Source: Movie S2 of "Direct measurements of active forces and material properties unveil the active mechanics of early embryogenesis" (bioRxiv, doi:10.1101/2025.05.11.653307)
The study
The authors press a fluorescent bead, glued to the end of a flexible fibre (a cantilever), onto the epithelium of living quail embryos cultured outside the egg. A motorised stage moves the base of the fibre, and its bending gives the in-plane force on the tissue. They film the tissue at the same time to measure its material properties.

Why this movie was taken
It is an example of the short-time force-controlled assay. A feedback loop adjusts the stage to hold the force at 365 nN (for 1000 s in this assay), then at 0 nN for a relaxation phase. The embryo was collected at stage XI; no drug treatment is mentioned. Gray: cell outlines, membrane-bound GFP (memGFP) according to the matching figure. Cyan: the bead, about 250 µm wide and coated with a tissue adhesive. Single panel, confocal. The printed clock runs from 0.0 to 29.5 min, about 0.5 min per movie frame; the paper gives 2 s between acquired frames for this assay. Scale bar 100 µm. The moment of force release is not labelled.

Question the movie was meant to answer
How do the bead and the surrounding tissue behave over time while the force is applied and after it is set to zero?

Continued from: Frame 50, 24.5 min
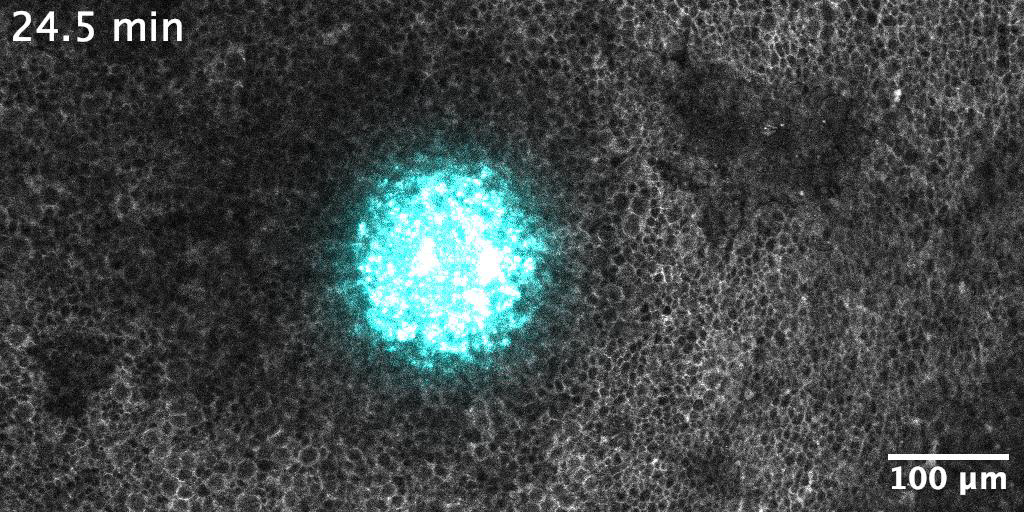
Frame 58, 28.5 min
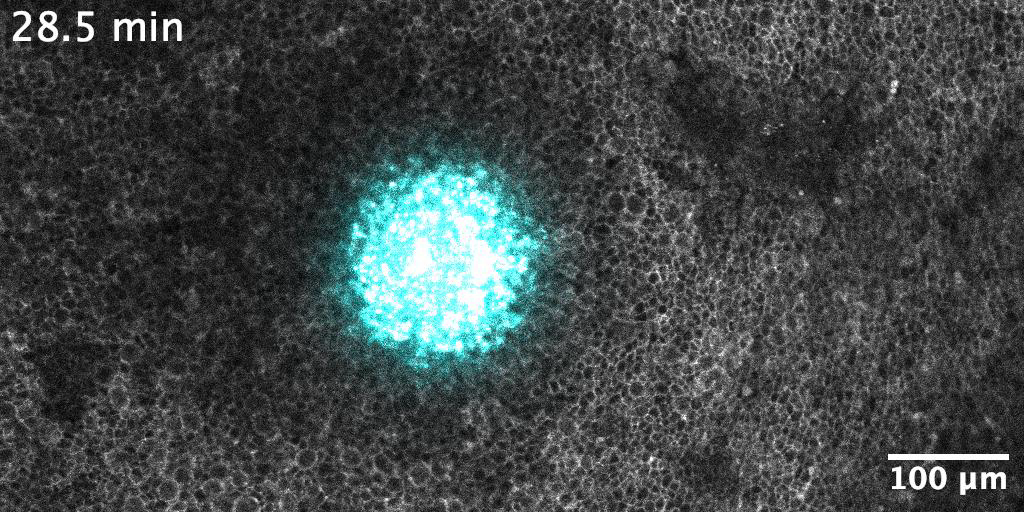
The epiblast is close to settling, with the bead returning only about 5 µm over these four minutes, against 8 µm in the previous four. Nearly all of this comes by about 26.5 min, and later changes are near the tracking error. Total return is about 40 µm, about a third of the displacement at release. A slowing recovery that leaves most of the displacement fits a viscoelastic sheet: stretched cortices and junctions give back their stored strain, while actomyosin and junctional turnover has probably reset much of the network's rest configuration. No such turnover is visible here.

The embryo's own movement now matches or exceeds the remaining recoil. The bright pair of specks far ahead moves about 8 µm, mainly sideways and partly backward, and cells behind the bead drift about 3–5 µm sideways the other way, while specks over the dark patch stay put. Some of the bead's residual drift may therefore be tissue flow, so neither the recovered nor the permanent fraction is exact. The visible mosaic shows no clear tear, and neighbour exchange still cannot be followed.

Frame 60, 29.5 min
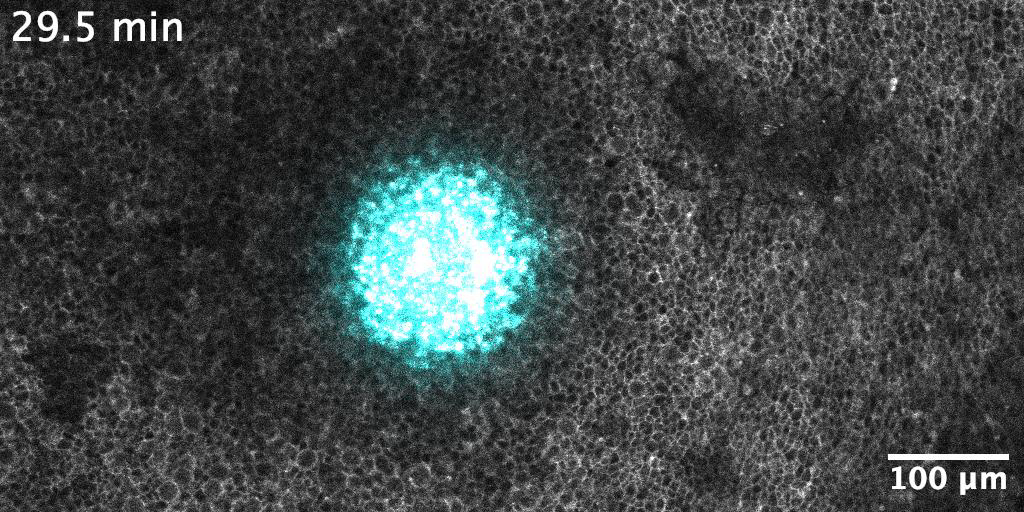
The epiblast has nearly settled at zero force: over this last minute the bead moves no more than about 1 µm, within tracking error, and nearby cells hold their places with it. Cells several hundred micrometres ahead still shift about 1–2 µm sideways to the bead's path, and those behind about 1 µm the other way, so the embryo's own slow flow appears to continue after the recoil has faded. A balance between residual recoil and flow could also look like rest at the bead.

The bead ends nearly 80 µm from its start, with about a third of its displacement at release returned. Fast yielding, long creep and partial, slowing recoil together describe a viscoelastic sheet. Junctions and cortices probably stored the recoverable strain, while actomyosin and junctional turnover, possibly with cell rearrangement and the divisions seen along the way, dissipated the rest. The embryo's own movement blurs that split, and a slower recovery may outlast the movie. No clear tear appears.

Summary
The epiblast is an epithelial sheet whose junctions and contractile cortex carry load from cell to cell. Under the bead it behaved as a connected, viscoelastic sheet. It yielded about 23 µm in the first half minute, probably partly by elastic stretching. It then crept to about 59 µm by 4.0 min, 95 µm by 10.0 min and 115 µm by 16.0 min, slowing unevenly without a clear plateau. Actomyosin and junctional turnover probably set this pace, although neither is visible here.

Nearby cells followed the bead closely, and the motion faded only gradually: by 16.5 min, cells about 410 µm ahead had moved some 50 µm. Cells ahead spread sideways and cells behind drew together. Recoil began after 16.5 min, from about 118 µm, matching the 1000 s load. The bead returned about 16 µm within a minute, 27 µm by 20.5 min and 40 µm by 28.5 min, then nearly settled, ending almost 80 µm from its start. The mosaic showed no clear tear. Several cells divided before and after release. Sideways tissue movement far from the bead also went on in both phases, so the embryo was probably also flowing by itself.

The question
The movie answers this partly. The bead's behaviour is clear: a fast step (0.0–0.5 min), long creep (0.5–16.5 min), quick recoil (16.5–17.5 min) and slow, incomplete return (to 29.5 min). About a third of the displacement came back. The surrounding sheet moved with the bead in both phases: cells 130 µm straight ahead or behind travelled most of the bead's distance, cells a similar distance to the side about half in the first step and the recoil. The recoil was smaller than the first step (about 11 µm by 17.0 min, against 23 µm by 0.5 min), so even early yielding may not have been wholly elastic. This fits partly elastic, strongly dissipative tissue.

The split is not exact, because embryo movement adds to the bead's path and no force trace is shown. The creep curve alone does not separate steady flow from a slow elastic element. Some divisions could be followed, but outlines are not clear enough to show how far creep involves cell shape change or neighbour exchange.

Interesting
1. A bright pair of specks far ahead moved across the bead's path at roughly 2 µm/min from 4.0 to 29.5 min, whereas along the path it went about 45 µm forward under load and 14 µm back afterwards. Cells around it moved alike, and cells behind the bead drifted sideways the opposite way. Intrinsic flow may simply add to the load-driven motion. Confidence is fairly high that flow continues without load, moderate that it was the same under load, when the bead also spreads tissue sideways. Test: velocity maps before, during and after loading, and with an unloaded bead.

2. Specks over the dark patch stayed fixed while its edge moved with the cells. The epiblast may slide past another layer or a fixed surface, whose friction could set how far load spreads. Confidence in separate layers is fairly high; their identity is unknown. Test: z-stacks with layer markers, then loading isolated epiblast.

3. At least five cells divided: one ahead and to one side by 4.0 min, one behind by 15.5 min, and three neighbours beside the bead between 21 and 24 min. In the chick epiblast, division is thought to fluidise the sheet by prompting intercalation (PMC7511600), so divisions could help it yield. Confidence in the divisions is high, in their mechanical role low. Test: a nuclear reporter, and creep with division blocked, controlling for effects on the cortex.

